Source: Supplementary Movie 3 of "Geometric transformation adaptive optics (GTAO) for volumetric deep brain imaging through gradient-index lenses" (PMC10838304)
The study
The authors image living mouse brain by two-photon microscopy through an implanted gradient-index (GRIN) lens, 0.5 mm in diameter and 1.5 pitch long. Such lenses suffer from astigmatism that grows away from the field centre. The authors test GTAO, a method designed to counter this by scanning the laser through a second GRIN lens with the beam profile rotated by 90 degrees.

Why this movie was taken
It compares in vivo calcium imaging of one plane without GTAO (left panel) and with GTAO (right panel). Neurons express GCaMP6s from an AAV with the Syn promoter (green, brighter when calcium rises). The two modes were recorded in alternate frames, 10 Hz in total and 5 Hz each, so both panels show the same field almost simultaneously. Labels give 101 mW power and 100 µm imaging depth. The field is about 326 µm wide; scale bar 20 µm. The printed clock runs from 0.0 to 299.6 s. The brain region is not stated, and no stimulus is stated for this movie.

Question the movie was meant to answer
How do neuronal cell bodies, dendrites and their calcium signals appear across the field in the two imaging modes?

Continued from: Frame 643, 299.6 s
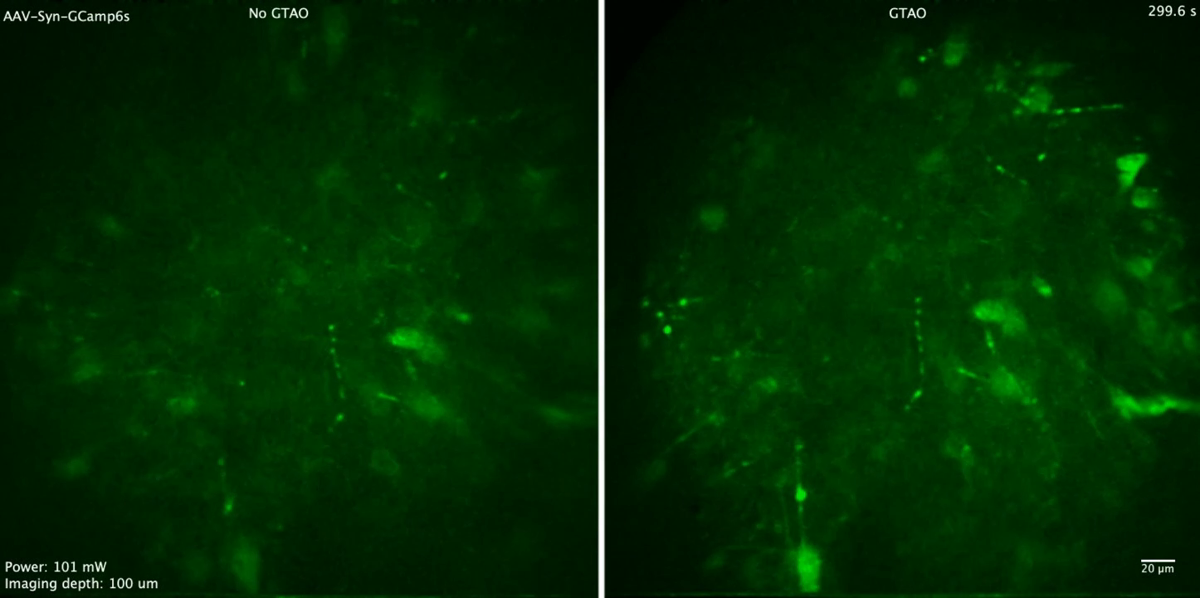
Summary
Neurons here report calcium through GCaMP6s: spikes and synaptic input let calcium enter, the indicator brightens, and pumps clear calcium over seconds. The central neuron's soma is saturated, so its dendrites are the readable part. They brighten together near 17, 42 to 45, 84 and 129 s in both modes. The rises at 17, 84 and 129 s come without a quick depth shift or a clear neuropil rise, so back-propagating spikes are the best explanation. The soma beside its main dendrite's tip rises alone near 121 s. Shared rises, probably common input, peak near 45, 104 and 141 s across nearly the whole field, with weaker ones near 209, 249 and 255 s; their neuropil signal halves in about 2 to 4 s, as calcium clearance would. Those at 45 and 209 s come without a detectable quick shift; those at 104, 141, 249 and 255 s coincide with one. Slow drift fills the rest, with a lasting step in depth near 103 s and a larger one near 247 s. Brief excursions near 255 and 260 s cut the central neuron's nucleus, and by 299.6 s the plane has largely left the central and upper somata.

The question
The movie answers this clearly for structure and partly for calcium. Near the centre, soma, main dendrites and varicosities look similar in both modes (0.0, 100.8 s). Farther out, GTAO resolves the upper neuron's beaded process, the bright somata pair and the thin process with a swelling, which are faint or smeared without it (0.0, 112.0, 299.6 s). The gain is not universal: the spindle-shaped cell is as clear or clearer without GTAO (112.0 s), perhaps because the modes sample slightly different depths, and some edge structures stay blurred with it. For cells bright enough to follow in both, the time courses nearly coincide (correlation 0.97 to 0.98 for three neighbouring somata, 0.94 for neuropil and the side branch), so the same signals appear in both modes. Depth movement is shared too, so agreement does not prove calcium, and saturation hides the brightest somata.

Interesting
Shared calcium rises often coincide with brain movement (104, 141, 249 s) but also occur without a detectable quick shift (45, 209 s), so movement does not explain them all. Arousal or locomotion could drive both. Running can shift the cortex by several micrometres in depth and mimic activity (PMC7318612). AAV-synapsin indicators can also cause aberrant waves in hippocampus, but these travel at only 5 to 25 µm/s (PMC11265795), whereas here almost the whole field brightens within about a second, so that is less likely. Record running and pupil size, with a calcium-independent red fluorophore and fast volumetric imaging.

The central soma stays saturated through quiet periods, while many neighbours are dim. Strong expression seems likeliest, with low to moderate confidence, with repeated bursts adding to it. The dark area near 255 and 260 s suggests its nucleus still excludes indicator, which argues against the filled nuclei linked to GCaMP6 toxicity after long AAV expression (PMC4177405). Lower power, expression normalised to a red marker, and targeted electrophysiology would test this.

Two beaded structures do not follow the central neuron's dendrites: the varicosities crossing its main dendrite, which stay in place for 300 s, and the middle descending process, which was treated here as a dendrite. The first probably belongs to another cell's axon, with moderate confidence; the second could be an axon, another cell's process or a dendrite at a different depth. Sparse labelling, a presynaptic marker and tracing through a z-stack could test this and any synaptic contact.

